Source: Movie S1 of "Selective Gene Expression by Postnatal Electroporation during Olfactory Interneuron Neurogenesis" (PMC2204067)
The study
The authors inject plasmid into the lateral ventricles of newborn mice and apply voltage pulses, so that progenitors of the subventricular zone take up the gene. They then study the descendants of these cells, which migrate along the rostral migratory stream (RMS) to the olfactory bulb.

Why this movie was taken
It is part of the calcium imaging done with the electroporated sensor. It shows immature cells in the RMS of the olfactory bulb, in a slice from a mouse electroporated with pCAG-GCaMP2 (a GFP-based calcium reporter, brighter when calcium rises). Single greyscale panel, 20X water immersion objective and CCD camera, room temperature, slice perfused with oxygenated Ringer. The methods give one image every 4 s, 396 s in total, which fits the 100 frames. No clock or scale bar is visible and no structure is labelled. The file has no descriptive caption; the text mentions no stimulus for this movie, but does not say outright that none was applied.

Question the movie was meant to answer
Does the fluorescence of the labelled cells change over the recording, and if so, where and when?

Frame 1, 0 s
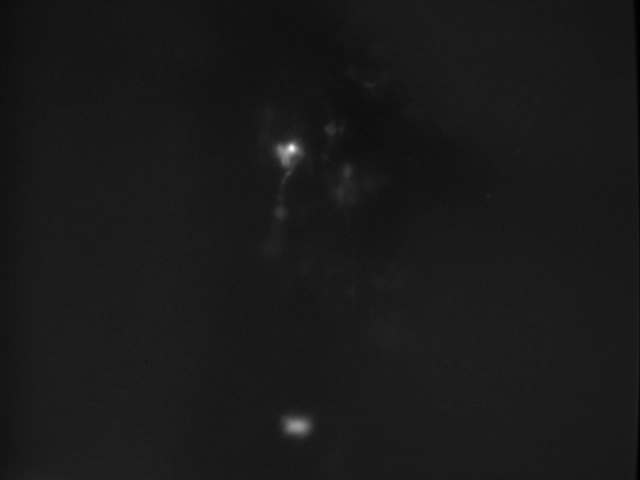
Immature interneurons, born in the subventricular zone and now in the RMS of the olfactory bulb, make up the system here. In earlier work, such neuroblasts move along one another in chains, each led by a process that extends ahead of the soma, and then leave the stream to become granule or periglomerular cells. Their calcium rises spontaneously, through voltage-gated channels, release from internal stores, and GABA, which tends to depolarize cells this young. These rises are thought to help pace migration and maturation. GCaMP2 joins calmodulin and its target peptide M13 to a circularly permuted GFP that brightens when calcium binds, so the recording asks which cells change calcium, and when. At one image per 4 s it can follow slow transients but not single spikes.

At the start, only a few cells show the reporter, as expected from sparse electroporation. One bright soma, or a tight cluster of two or three, gives off a thin process with a swelling along it, probably a leading process, although the swelling could be another cell. Neighbours are faint and blurred, probably deeper. Brightness now cannot separate high calcium from high expression or better focus, so this is only a baseline; the isolated blocky patch far from the group may not be a cell.

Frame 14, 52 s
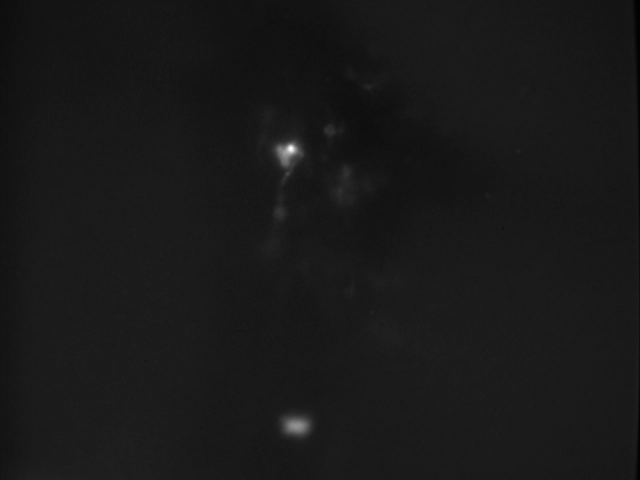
A few neuroblasts already show small calcium changes in these 52 s, all close to the limit of detection. A round cell in the blurred group beside the bright cluster dims by about 12% over the first 36 s while the rest of that group loses only a few per cent. It was probably recovering from a calcium rise that began before the recording, although a slow focus change could add to this. A small star-shaped cell nearby peaks at about 8 s and sinks back by about 40 s. Fainter patches rise and recover too: one past the swelling, in line with the bright cluster's process, at 16 to 20 s; one on the side of the small dim cells at about 40 s; and one beside the swelling at 44 s. Each gains only 4 to 9%, tissue glow included.

The process and its swelling show no transient; their slow fading fits bleaching or focus drift. The bright cluster stays within about 3% of its start, too little to call. The somata also hold their places relative to one another, as expected: RMS neuroblasts in slice cultures averaged about 42 µm per hour (PMC3038882), or about half a micrometre in this time, and probably less at room temperature. The interval is therefore a low-activity baseline, not a silent one.

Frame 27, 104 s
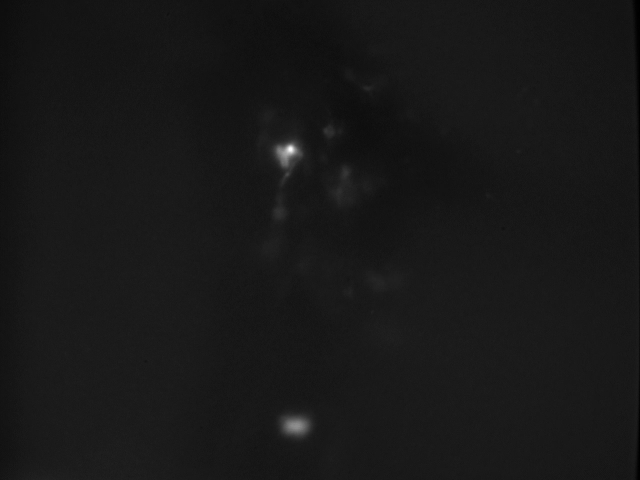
Many neuroblasts now raise their calcium within about 30 s of one another. A patch among the faint cells beyond the process brightens first, at 76 to 80 s, and at 80 s so do several dim patches around the bright cluster. The strongest response comes on the opposite side of the cluster: a cell with a thin curved process peaks at 88 s, about 30% above rest, and its rounded partner peaks one image later, by about 35%. The patch past the swelling rises at 88 to 92 s, and another between it and the small dim cells rises at 84 and again at 96 s. The curved cell and its partner are back near rest by about 104 s, so these are complete transients. Empty tissue does not brighten with them, so calcium binding to GCaMP2 explains them better than a focus or lamp change.

A deep patch farther out, probably one neuroblast or a small group, begins to rise at 100 s and is clearly bright at 104 s. The staggered order could reflect a signal shared through GABA, ATP or gap junctions, or independent cells coinciding; the calcium source is not visible. The brightest soma of the cluster gains only about 3% at 84 s, so it may join weakly. Its process and swelling show no transient.

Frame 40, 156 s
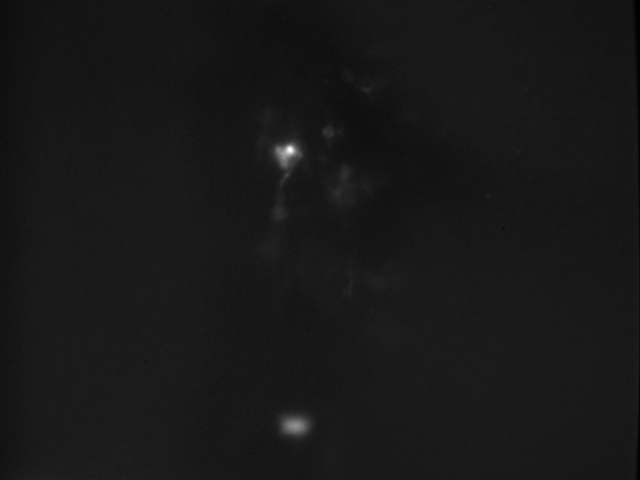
The deep neuroblast, or small group, that brightened at 104 s completes a calcium transient: its GCaMP2 signal halves in about 8 s and is near rest by about 120 s. In pyramidal neurons at room temperature, GCaMP2 transients after short spike trains halve in about half a second (PMC2262942), so the slow decay here probably reports calcium that stays raised for seconds while pumps and exchangers remove it, rather than a slow sensor.

Activity continues in other cells. The patch that led the earlier burst brightens again at 120 s. A sequence then crosses the faint cells near the bright cluster's process: a patch beside the swelling peaks at 136 s, one farther beyond at 140 s, and the blurred patch past the swelling at 148 s. The last fires 56 s after its previous rise. The order suggests a signal passing between cells, but each may also be keeping its own rhythm.

At 156 s the deep site rises again, by about 12%, and beside it a thin process lights up on a small, dim cell whose body has barely changed. Calcium has probably risen first in the process. The bright cluster shows at most a 2% rise near 132 to 136 s, and its process and swelling none.

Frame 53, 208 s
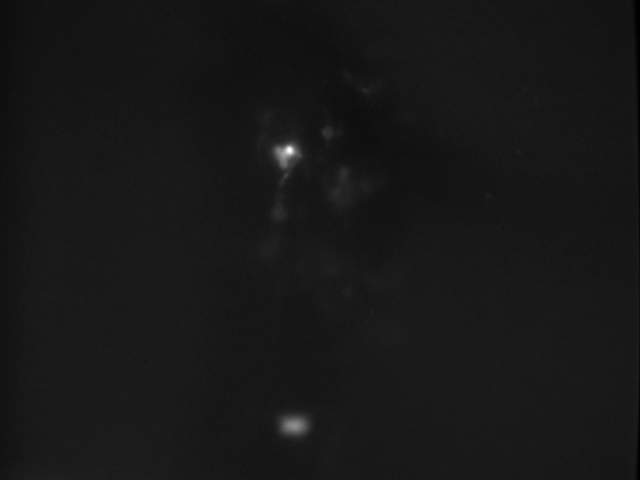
The small neuroblast whose process lit up at 156 s now raises calcium in its body, which peaks at 160 s about a third above rest, one image after the process. The process is almost lost at 164 s while the body is still bright, and the body is at rest by 168 s. Calcium therefore seems to start in the process and reach the soma within about 4 s, as entry through channels there or store release along it could produce; one event at this frame rate does not settle it. Loss of the process is loss of GCaMP2 signal, not retraction. The neighbouring deep site fades by about 176 s, completing its own smaller transient.

Other cells then fire. The curved cell on the opposite side of the bright cluster rises by about 13% at 168 s, without its rounded partner, so the two can act separately. Near the bright cluster's process the earlier sequence repeats: the patch beside the swelling at 188 s, the next at 188 to 192 s and the blurred patch past the swelling at 200 s, about 52 s after the last round. A patch between these and the small cell peaks at 208 s. The bright cluster, its process and the swelling show no clear transient.

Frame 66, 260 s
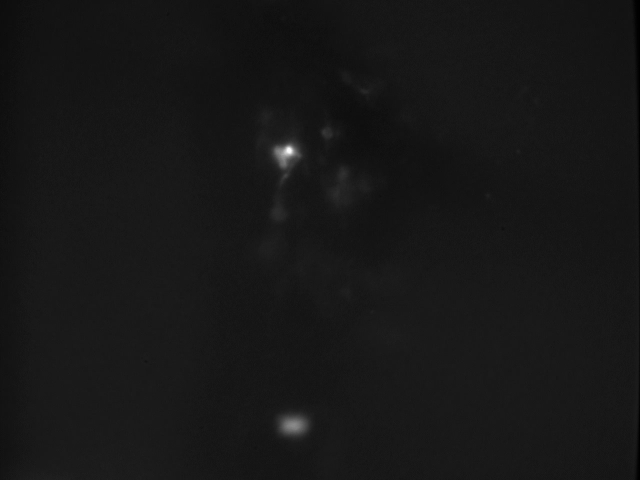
A second crowded burst of calcium rises runs through the neuroblasts between about 236 and 252 s. The sequence near the bright cluster's process returns first, at 236, 240 and 248 s, about 48 s after its last round. The deep site rises at 240 s, one image before the small cell beside it, whose body and process both light up at 244 s, the body by more than 40%. The small cell last fired 84 s earlier, so it stays excitable, and the deep site began to brighten before it or with its process both times.

On the opposite side of the bright cluster, the curved cell rises at 244 to 248 s and its rounded partner at 248 to 252 s. This is a strong transient, about 25 to 30%, in the same order as the first burst. A patch between the small cell and the process follows at 252 s. Most sites are near rest by 260 s, though the rounded partner is still fading.

Cells far apart rise within seconds while empty tissue and the bright cluster stay steady. A shared input or coupling through cells without label therefore deserves as much weight as chance overlap of independent cells, but there is no visible front joining the two sides.

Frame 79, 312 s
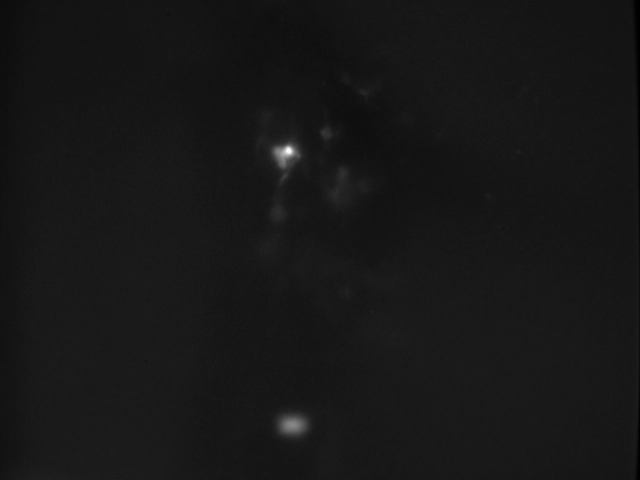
Calcium activity continues in several neuroblasts, with smaller rises than in the last burst. The faint patch beyond the bright cluster's process fires again at 264 s, only 24 s after its previous rise, and a dim patch on the opposite side brightens at about 268 s. The curved cell there follows at 284 s and its rounded partner at 292 s, both back near rest by about 304 s. The order of these two is the same as before, with a lag of up to two images.

The small, dim cell rises at 292 s, by about 19%, and is at rest by 304 s. Its process brightens weakly at 292 s and is lost at 296 s while the body is still raised, so this is a smaller version of its earlier events, 48 s after the last. The shorter gap argues against a fixed period for this cell. Its deep neighbour barely changes, so the small cell can fire without a clear rise there.

The blurred patch past the swelling fires at 300 s, after the patches beside the swelling and beyond it at 284 s, and so keeps to its interval of about 50 s. A large blurred patch still farther out rises at 300 s for the first time. The bright cluster, its process and the swelling show no clear transient.

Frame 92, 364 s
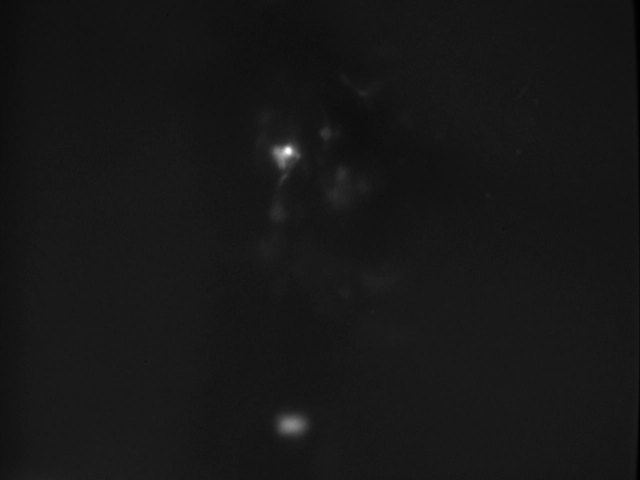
The neuroblasts are quiet until about 330 s and then fire in a loose group. The patch beside the swelling rises weakly at 336 s, the next patch at 340 s and the blurred patch past the swelling at 348 s, another round of the sequence that has recurred about every 50 s. A patch between these and the small dim cell brightens at 344 to 348 s. On the opposite side of the bright cluster, the rounded cell rises by about 14% at 340 s without its curved partner, so each of the pair can fire alone. A dim patch flanking the bright cluster rises at 348 s, and the brightest soma gains about 3%, which may be a small calcium rise or glow from that neighbour.

The deep neuroblast, or small group, begins to rise at 360 s and is clearly brighter at 364 s, by about 14%, about two minutes after its last strong event. The small cell beside it stays at rest, as it did when this site fired at 104 s, so a rise there does not always recruit it. Local calcium entry or store release explains the change better than focus or lamp output. Only the onset is visible, so a fall back to baseline is still needed to confirm a transient.

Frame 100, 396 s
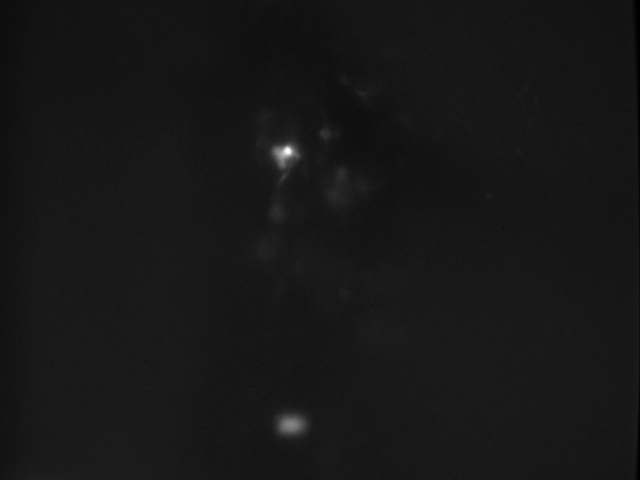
The deep neuroblast, or small group, that brightened at 364 s completes its calcium transient, close to rest by 372 s, then has a smaller second rise at 376 to 380 s. As it does, the curved cell opposite the bright cluster rises at 376 s and its rounded partner at 380 s, again in that order, each by about 20%. The small cell fires at 380 s too, by about 40%. Its process lights up with the body, is still visible at 384 s and is nearly gone at 388 s, so body and process recover almost together this time, and the cell is at rest by 392 s.

Activity then passes to other cells. A patch between the small cell and the bright cluster's process brightens at 384 to 388 s. The patches beside the swelling and beyond it, and a large one farther out, rise at 392 s, and the blurred patch past the swelling is still rising at 396 s, about 48 s after its last peak. This is too late to see it recover.

Over the recording, then, calcium rises recur at about ten sites on both sides of the bright cluster. Some are nearly periodic and others irregular, with loose groupings in time. The bright cluster changes by only a few per cent, and its process and swelling show no transient.

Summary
Immature interneurons in the RMS show repeated, spontaneous-looking calcium transients at about ten sites on both sides of the bright cluster. GCaMP2 brightens as calcium enters the cytosol, through membrane channels or from stores, and dims as pumps and exchangers probably clear it. The first 50 s hold only small changes. A burst from 76 to 104 s then involves many cells, strongest in a curved cell opposite the faint group and its rounded partner (88 and 92 s), and ends with a deep site at 104 s. A second burst runs from 236 to 252 s and looser groups occur around 340 to 348 s and 376 to 396 s. The deep site also fires at 156, 240 to 244 and 364 s; the small cell beside it fires at 160, 244, 292 and 380 s, its process leading its soma by one image at 156 to 160 s. A blurred patch past the swelling fires about every 50 s from 92 s on. The bright cluster changes by only a few per cent, and no soma visibly migrates on its own; the labelled tissue drifts slowly and smoothly, shifting most on the side of the curved cell.

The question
Yes, fluorescence changes repeatedly in many of the dim cells. Clear rises reach about 10 to 45% above resting signal, tissue glow included, so the true calcium responses are larger. Most recover within about 8 to 20 s, while empty tissue beside them does not change, so focus or lamp changes explain them poorly. Rises before 50 s are weaker. The slow fading of the process and swelling has no recovery and fits focus drift or bleaching. The movie answers where and when well, but only partly which cells, because blur merges neighbours. It does not establish the calcium source or exclude an unmentioned stimulus.

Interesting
The patch past the swelling fires at 92, 148, 200, 248, 300 and 348 s and is rising again at 396 s. Two other patches near the process usually fire 4 to 16 s before it. Either a signal passes along the cells in each round, or separate oscillators share a similar period. The repetition is well supported, the coupling is not. Gap-junction waves are described among SVZ progenitors and niche astrocytes (reviewed in PMC4820452), and the general promoter could label glia as well. Faster imaging, gap-junction or GABA-receptor blockers and a glial marker would test these ideas.

Bursts near 76 to 104 and 236 to 252 s bring distant cells together. Randomly shifting the sites' activity in time rarely gives as much grouping (about 2% of trials), which hints at shared input, but one short recording cannot prove it. The deep site brightens 4 s or less before the small cell's soma at 156 to 160 and 240 to 244 s, yet fires alone at 104 and 364 s, so any link is not obligatory.

The brightest cluster gains at most about 3 to 4%, at 84 and 348 s. It could be nearly quiet, have calcium buffered by abundant sensor, or be damaged with calcium already high; glow from neighbours may add to these small rises. A depolarizing potassium challenge, a co-expressed calcium-insensitive marker and a viability dye could distinguish these possibilities.

